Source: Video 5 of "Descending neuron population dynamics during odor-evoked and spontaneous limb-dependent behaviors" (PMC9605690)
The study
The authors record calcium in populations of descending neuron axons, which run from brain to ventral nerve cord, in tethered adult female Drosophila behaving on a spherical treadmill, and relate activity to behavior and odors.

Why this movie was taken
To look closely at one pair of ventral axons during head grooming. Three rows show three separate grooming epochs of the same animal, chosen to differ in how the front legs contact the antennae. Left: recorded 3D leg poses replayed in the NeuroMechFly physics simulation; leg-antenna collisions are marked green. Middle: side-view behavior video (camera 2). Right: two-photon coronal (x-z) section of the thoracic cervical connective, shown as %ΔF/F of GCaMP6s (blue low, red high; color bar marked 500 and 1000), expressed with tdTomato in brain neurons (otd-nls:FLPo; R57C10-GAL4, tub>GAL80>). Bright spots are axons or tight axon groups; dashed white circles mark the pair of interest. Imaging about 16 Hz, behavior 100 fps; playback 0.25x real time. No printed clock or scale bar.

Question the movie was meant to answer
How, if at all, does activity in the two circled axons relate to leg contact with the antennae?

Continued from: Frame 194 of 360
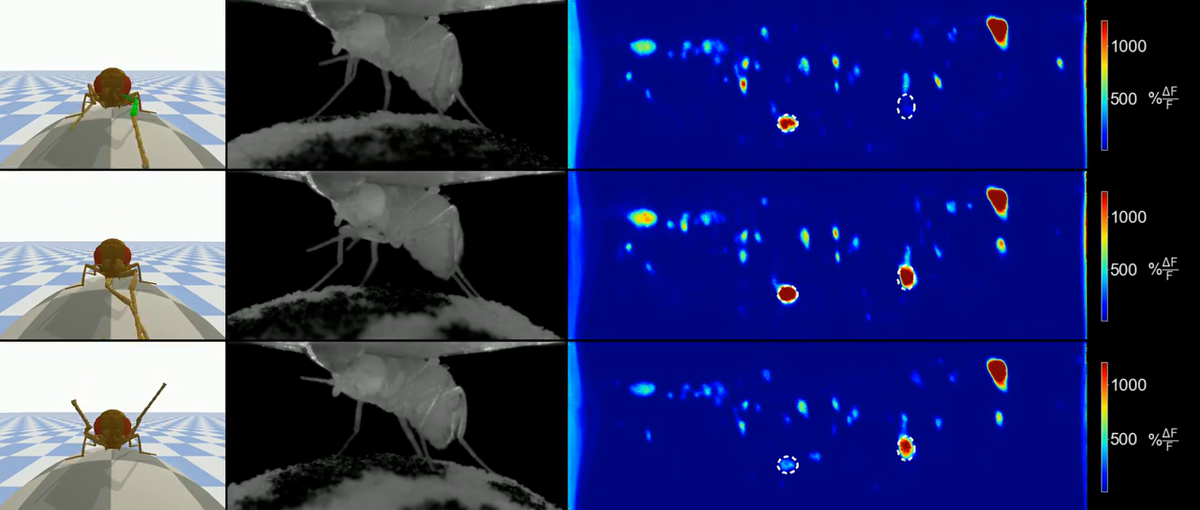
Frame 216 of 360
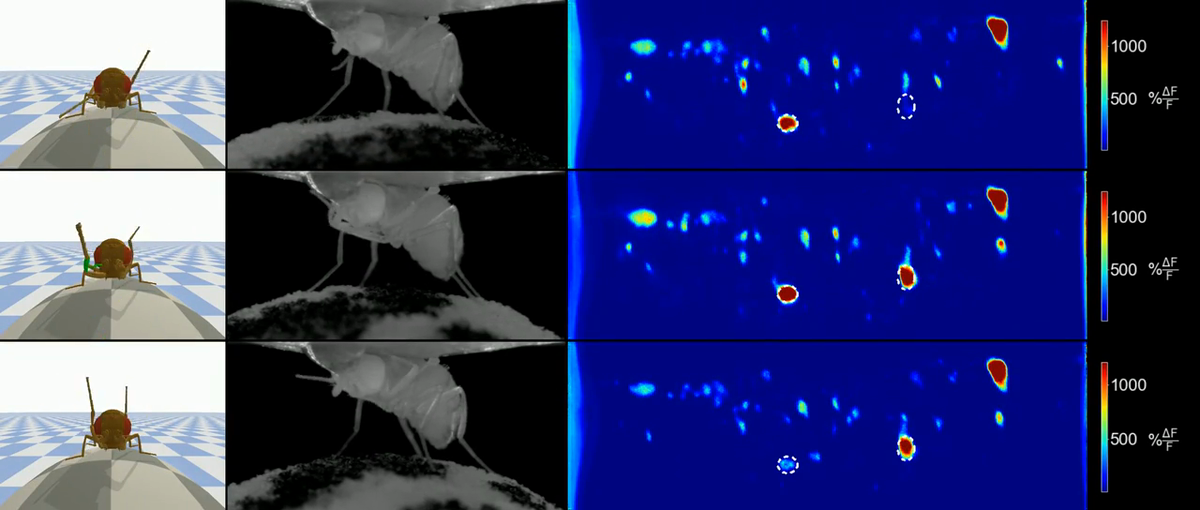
The two axons hold their separate high calcium levels through repeated one-sided strokes, as expected if brief bursts recur faster than GCaMP6s decays. In the third epoch, one front leg sweeps down twice while the opposite leg stays raised, and contact is flagged in both sweeps. The already active axon gains slightly and reaches the top of the scale, while its partner stays faintly raised. In the first, the opposite leg cycles with the selectivity reversed, collides again on its usual side, extends below the head and lifts, so renewed touch can help sustain the high level there.

In the second epoch, flagged contacts fall on one side only, yet both axons remain at the top of the scale. Earlier bilateral activity and the clipped scale could hide a fall, so this does not yet contradict side-specific touch.

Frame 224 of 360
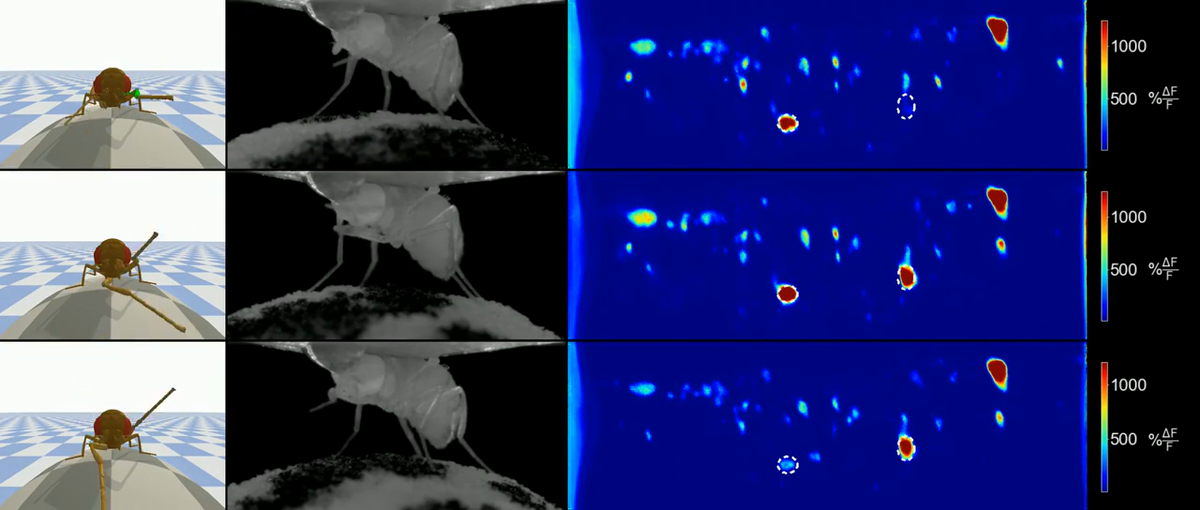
One-sided touch continues in the first and third epochs, which helps explain why each keeps only one of the pair at high calcium. In the first, the active leg sweeps down into a flagged collision, extends below the head, then collides again on the same side as it swings back up. One cycle can therefore deliver two touches, one on each phase of the stroke, and the high level there need not be slow decay alone.

In the third, the sweeping leg makes contact on its usual side while the opposite leg dips outward and lifts again without a flag. The partner axon stays faintly raised, so that leg's movement without touch does not visibly recruit it. In the second, contact stays on one side until that leg crosses below the head.

No circled axon visibly changes, but the interval spans only about one calcium image, and the clipped second epoch still cannot test side-specificity.

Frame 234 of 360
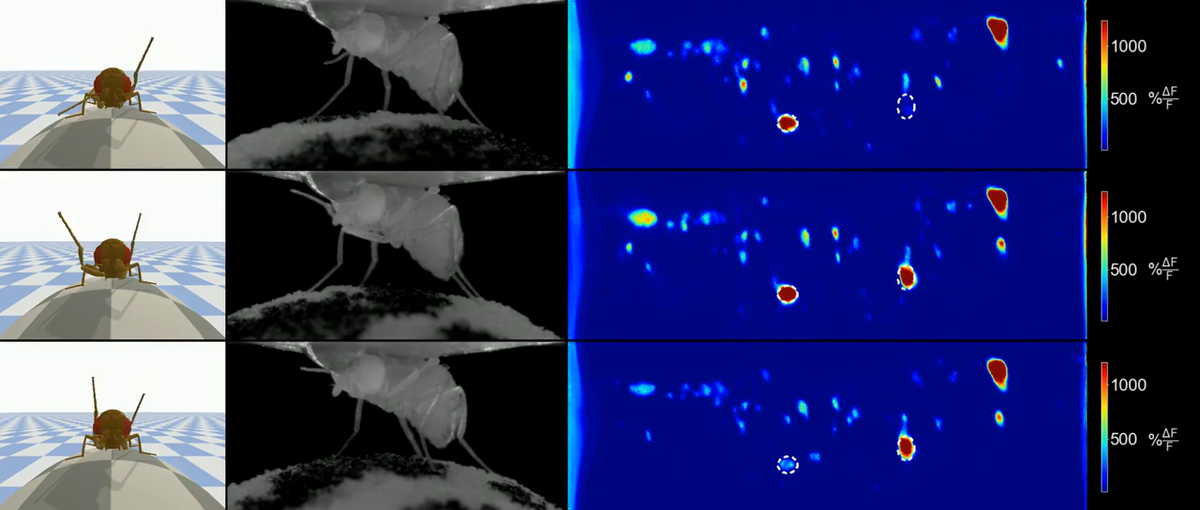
In the second epoch, antennal touch reaches both sides again, fitting the high calcium in both axons. Contact is flagged first on one side while the front legs cross below the head, then on the other as that leg swings up. This eases the mismatch raised when recent contacts there fell mostly on one side, though the clipped scale still hides any increment.

All three epochs then enter a contact-free raised phase. In the second and third, the fly holds both front legs up in much the same posture, yet both axons are high in one and only one in the other. Calcium therefore follows the recent history of strokes and touches rather than present leg position; the third epoch's last touch, on its usual side during the upswing, fits that history. In the first, the active leg lifts out of contact and its axon stays high, the partner near baseline. No decline appears, but this pause probably lasts about one calcium image, too short for GCaMP6s to decay visibly.

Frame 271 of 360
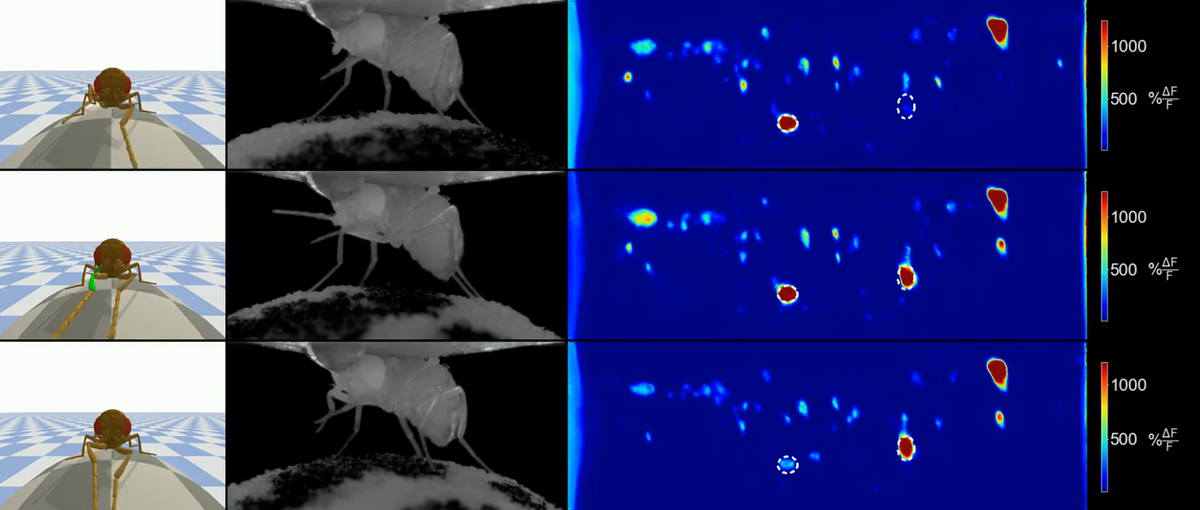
The circled axons keep their recruitment patterns through several more strokes: one high in the first epoch, both in the second, the opposite one in the third. In the first, the active leg cycles between raised and lowered, with contact flagged in five bouts on its usual side. In the second, contact comes on one side, then twice on the other, then back on the first as both legs extend below the head. That bilateral history fits high calcium in both axons.

The third epoch offers the useful test. Both legs lift and dip for about 0.3 s with no contact flagged, and the partner axon stays only faintly raised, so lifting and dipping both legs without touch does not visibly recruit it. The legs then come down together, with a brief contact on both sides and then on the partner's side alone; the partner has not yet brightened, but too little time has passed to judge. Its active counterpart stays at the top of the scale, where a small fall would be hidden. Slow GCaMP6s decay could hold it there, as could brief unflagged touches or continuing one-sided drive.

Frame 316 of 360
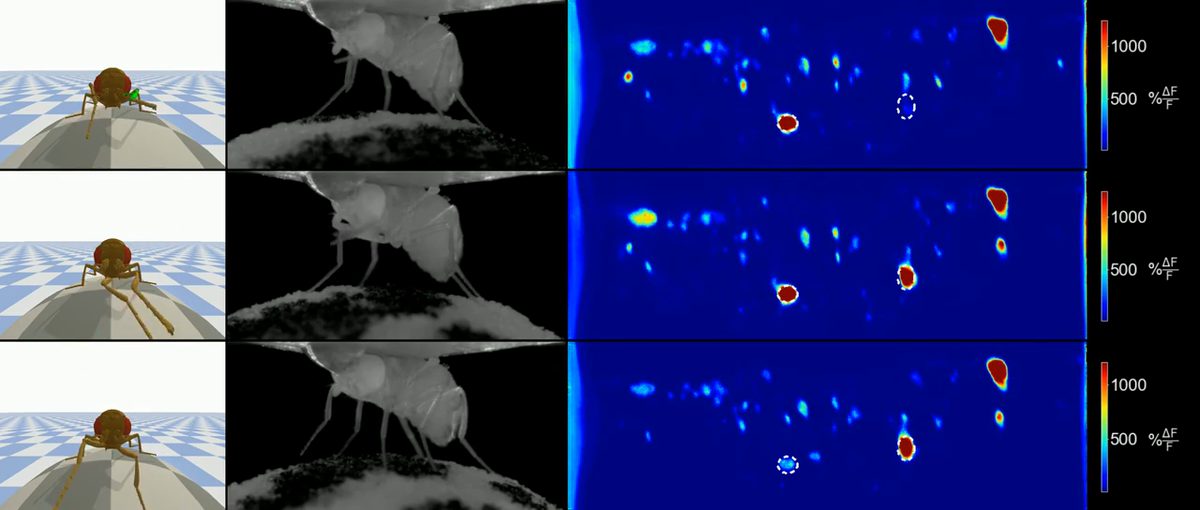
In the third epoch the fly stops grooming, which separates calcium in the active axon from ongoing leg movement. The front legs swing down from the head, spread onto the ball and stay planted in a standing posture, with no contact flagged. The axon nevertheless remains at the top of the scale. Its partner drifts up only slightly, to about 450 %ΔF/F, despite the brief touch on its side at the end of grooming. With no strokes or touches visible, the active axon's persistence is most likely slow GCaMP6s clearance: the fly has stood for only about 0.2 s, and the clipped scale could hide a partial fall. A nearby uncircled lateral axon with a similar selectivity but below the clip has stopped rising and begins to dip, which fits input ending with grooming.

In the second, touches become brief and scattered on either side as head strokes give way to leg rubbing. Both axons stay high, whereas rubbing before any one-sided response in the third left them low, so recent contact history predicts calcium better than the current action. In the first, one-sided raise-and-sweep cycles continue and contact returns on the usual side, with only the same axon high.

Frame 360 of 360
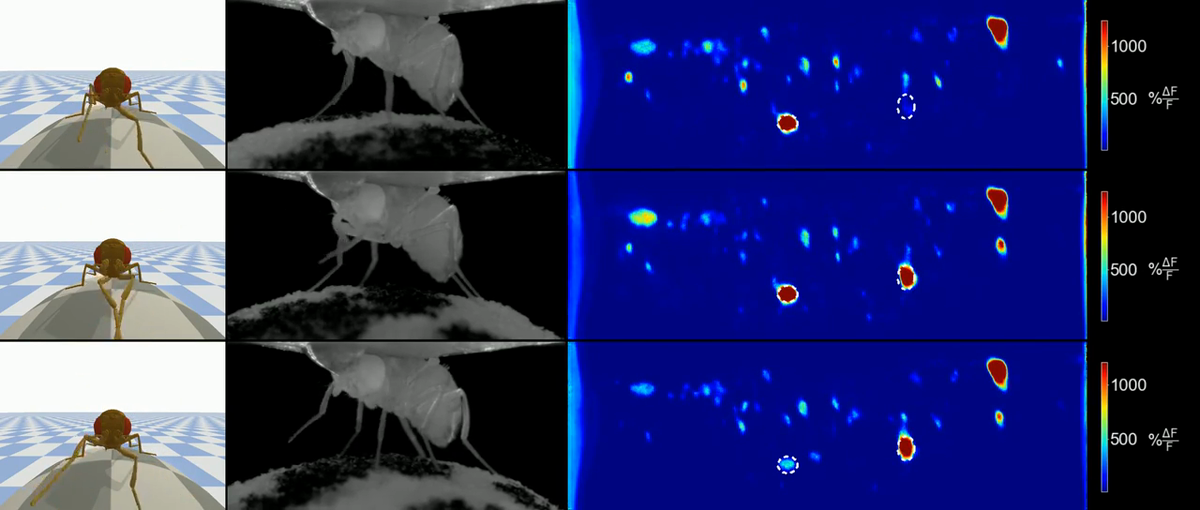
By the end, head grooming has stopped or given way to rubbing in all three epochs, yet the circled axons stay split as before: one high in the first, both in the second, the opposite one in the third. In the first, the active leg leaves its last flagged contact, swings outward and settles toward the ball. In the second, the front legs rub below the head, with collisions between them and a few brief touches beside the head on either side. In the third, the fly keeps standing, with small leg shifts.

The axons therefore do not follow leg position moment by moment. Slow GCaMP6s clearance most likely sustains the signal: standing in the third has lasted about 0.6 s, and the clipped scale could hide a partial fall. The uncircled lateral axon with similar selectivity, which is below the clip, falls about 10% over this interval, as slow clearance predicts.

Overall, the pair looks like left-right counterparts, each associated with repeated touch on one side of the head, not with a shared grooming command. One-sided motor drive remains possible: touch and asymmetric strokes occurred together, scattered touches sometimes failed, and calcium sometimes rose between touches. Deflecting a single antenna in a fly that is not grooming would separate them.

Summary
Descending axons carry brain output through the cervical connective to leg circuits in the ventral nerve cord. GCaMP6s followed two ventral axons, probably left-right counterparts, during three grooming epochs of one fly, each about 3.0 s of real time with a new calcium image every seven or so frames. Both began near baseline or faintly raised (frame 1).

In the second epoch, strokes touching both sides of the head raised the two together from the first images, to about 1000 %ΔF/F by frame 61 and the top of the scale (about 1240) by frames 100-132. In the first, the fly walked until about frame 60; one leg's repeated strokes then raised one axon, to about 480 by frame 100, 1160 by frame 168 and the top by frame 194. In the third, leg rubbing left both low; head grooming from about frame 115 recruited the opposite axon, to about 950 by frame 168 and near the top by frame 194. These patterns outlasted contact, including standing in the third epoch (frames 316-360), most likely because GCaMP6s clears slowly.

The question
Partly answered. Each axon's calcium goes with repeated contact on one side: contact on one side with one axon (first epoch, frames 74-224), contact mainly on the opposite side with the other (third, frames 115-224), and bilateral contact with both (second, frames 2-132). Leg rubbing and bilateral leg lifting without matching contact did not reproduce this, which argues against one shared grooming command.

Causality is unresolved, and the match is not touch for touch. Touch coincided with asymmetric strokes. In the third epoch, brief touches on the first epoch's side (frames 34-140 and 267-269) did not clearly recruit the partner, and the rise began within one calcium image of the first matching contact. In the first epoch, the axon crept up before any flagged touch and kept climbing through about 0.3 s without one (frames 128-164). Unflagged touches, slow calcium or one-sided motor drive could each explain this, and clipping hides later stroke-by-stroke changes. Without the section's orientation, same-side and crossed wiring cannot be distinguished.

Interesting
1. Two uncircled lateral axons show much the same pattern across epochs, with a delay. One brightens in the first and second, the other in the second and third (frames 224, 360 versus 1). In the study's head-grooming averages a lateral pair also brightens in most or all flies alongside the ventral pair, so they are probably counterparts. In the third epoch this axon stays below the clip, rises through a contact-free phase (frames 228-266), peaks near frame 298 and then falls about 14% as the fly stands. Shared side-specific antennal input or one-sided motor drive could explain the pattern. Confidence: moderate to high for the pattern, low for the cause. Test: deflect each antenna passively while imaging, and trace their cells of origin.

2. Several dorsal axons fade as grooming proceeds (frames 1 to 224). Most of them probably carry walking-related activity: the same positions brighten in this study's walking averages, and in the first epoch the ball is still turning until about frame 60. Their fading is then mainly decay after walking, though active suppression by grooming is not excluded. Confidence: high for the fading, moderate for the cause. Test: compare grooming that follows walking with grooming that follows rest.

3. Calcium in the circled axons builds over several strokes, so they could report accumulated grooming or touch. Indicator summation alone could explain it. Confidence: low for neural integration. Test: record voltage during controlled trains of antennal deflection.

